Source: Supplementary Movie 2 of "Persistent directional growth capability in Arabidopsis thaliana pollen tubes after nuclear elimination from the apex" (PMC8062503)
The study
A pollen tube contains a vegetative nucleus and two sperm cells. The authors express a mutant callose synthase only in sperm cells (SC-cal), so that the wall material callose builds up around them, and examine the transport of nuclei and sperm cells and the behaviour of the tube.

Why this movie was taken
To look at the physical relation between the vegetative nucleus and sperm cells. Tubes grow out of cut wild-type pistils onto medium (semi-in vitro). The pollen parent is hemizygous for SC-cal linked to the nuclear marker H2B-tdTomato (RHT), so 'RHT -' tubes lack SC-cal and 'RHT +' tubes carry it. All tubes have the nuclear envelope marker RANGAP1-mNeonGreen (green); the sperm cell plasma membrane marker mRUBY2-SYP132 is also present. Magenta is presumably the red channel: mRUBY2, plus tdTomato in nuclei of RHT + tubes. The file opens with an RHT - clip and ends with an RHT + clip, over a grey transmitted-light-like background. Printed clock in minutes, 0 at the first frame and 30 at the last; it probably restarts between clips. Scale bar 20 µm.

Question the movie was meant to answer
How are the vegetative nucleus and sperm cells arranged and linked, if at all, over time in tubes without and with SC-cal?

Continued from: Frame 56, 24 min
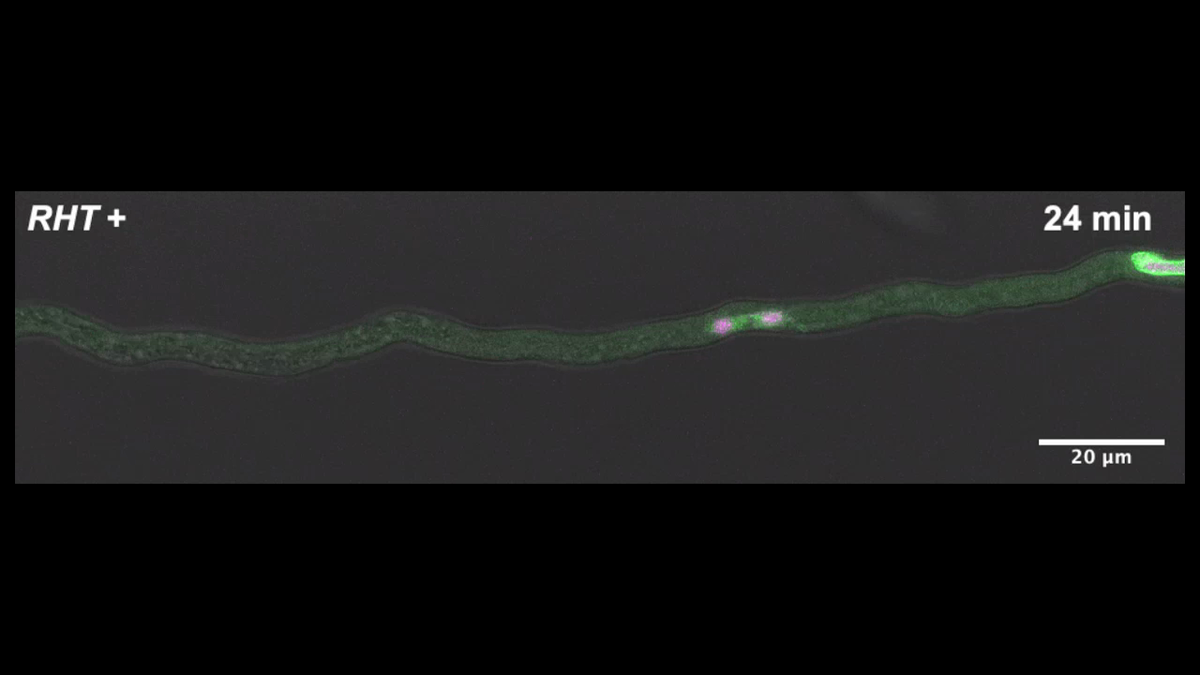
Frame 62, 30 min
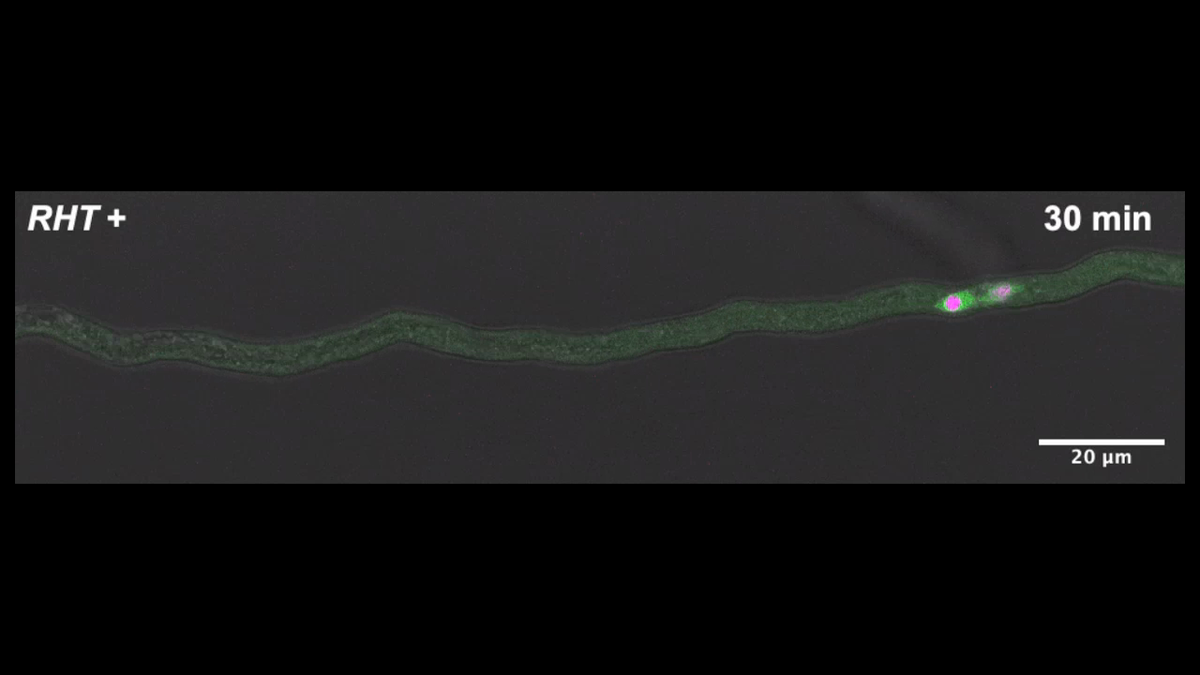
The sperm cells regain speed without any visible link to the vegetative nucleus, so the near-standstill after 16 min was a pause, not a lasting loss of transport. They cover about 37 µm in 6 min, faster than the tip growth measured earlier: 8 then 12 µm/min, slowing to about 5 and then 2-3 µm/min until 29 min, then about 7 µm. This weakens my suggestion that SC-cal impairs their movement in this tube. In other work, callose-coated sperm cells usually end up in the basal part of the tube, attributed to lost motility (PMC9729840), so impairment may be intermittent or build up later.

The nucleus's rear meanwhile stays within about 3 µm until 27 min, so the sperm cells cannot be under tow. The gap falls from about 55 to 30 µm. The rear then moves out of view within a minute, reopening the gap to at least 35 µm; its final size is unknown.

The front sperm cell tapers only briefly and shows no strand. The sperm nuclei stay about 8 µm apart, so the pair travels together. Compared with the control, this tube suggests that SC-cal probably breaks or prevents the nuclear link, while both cargoes retain separate cytoskeletal or flow-driven transport.

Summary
A growing pollen tube must carry its vegetative nucleus and two non-motile sperm cells forward. In the tube without SC-cal, they formed a flexible train for 30 min: the nucleus led, and the paired sperm cells followed within 0-9 µm. The gap repeatedly closed (9-10, 21 and 30 min) and reopened, and from 5 min a thin strand bearing SYP132 and RANGAP1 signal intermittently spanned it. The unit also reversed together (7-8 and 13-14 min). Sperm cells sometimes advanced while the nucleus stalled, so towing alone cannot explain their transport.

In the SC-cal tube, the gap was already 14 µm at 0 min, 30 µm by 2 min, 12-13 µm at its narrowest (14 min) and about 55 µm by 24 min, with no strand resolved. Both cargoes still moved, sometimes together (8-9, 15-16 min), often independently (11-15, 17-23 min). The sperm cells paused, then covered 37 µm from 24 to 30 min; over 30 min they averaged about 4.5 µm/min, the same as in the control. Both tips grew at 4-5 µm/min while in view.

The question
The movie answers partly. Without SC-cal, the nucleus leads a close sperm pair, apparently joined by an extensible strand, probably a membrane projection of the front sperm cell (5-6, 13, 17, 26 and 29 min). With SC-cal, the order persists but the close association is lost: the gap always exceeds the control's maximum, no strand is resolved (0, 2, 11 and 24 min), and the two move on separate schedules, most clearly at 13-15 min. Other work likewise finds that sperm cells move on their own when the male germ unit comes apart (PMC7921805). Physical attachment and force transmission remain unproven. The SC-cal tube was already separated at 0 min, so whether callose broke or prevented the link is unseen. One tube per genotype, unlabelled callose and focus changes limit generality. In another SC-cal tube from the same study (Supplementary Movie 1), the sperm nuclei came within about 3 µm of the vegetative nucleus at 14 min, then fell about 49 µm behind by 30 min, so a wide gap is not constant. Sperm cells with SC-cal usually end up in the basal tube (PMC9729840), which this tube's lively pair does not show.

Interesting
1. The vegetative nucleus crawls and forks, its ends advancing separately (SC-cal 0-4 and 14-15 min; control 26-30 min). Motors may pull its envelope at several sites. The shape changes are clear; the cause is a guess. Elsewhere, the leading edge of the moving nucleus lies along microtubules (PMC11211427), and without WIT/WIP envelope proteins the sperm cells go first (PMC7529407). Image microtubules and actin beside the forking envelope, and ask whether forks vanish in wit or myosin XI-i mutants.

2. Separated nucleus and sperm cells sometimes surge together across about 20-25 µm (SC-cal 8-9, 15-16 min). A tube-wide change in flow or motor activity could drive both; in other work, nuclear speed and direction follow actomyosin streaming around the nucleus (PMC11211427). Moderately sure, though coincidence is possible. Track organelles as flow tracers at higher frame rate and test whether their speed predicts the surges.

3. The SC-cal sperm nuclei stay 7-8 µm apart through pauses and runs, so sperm-sperm adhesion seems to survive losing the nuclear link. Yet a dark seam divides the cells, and the SYP132 band seen at the control junction is not visible, perhaps only because of display settings. A shared callose coat might hold them together. Pairing is clear, the mechanism is not. Stain callose, examine the junction by electron microscopy, and compare spacing across many tubes of both genotypes.

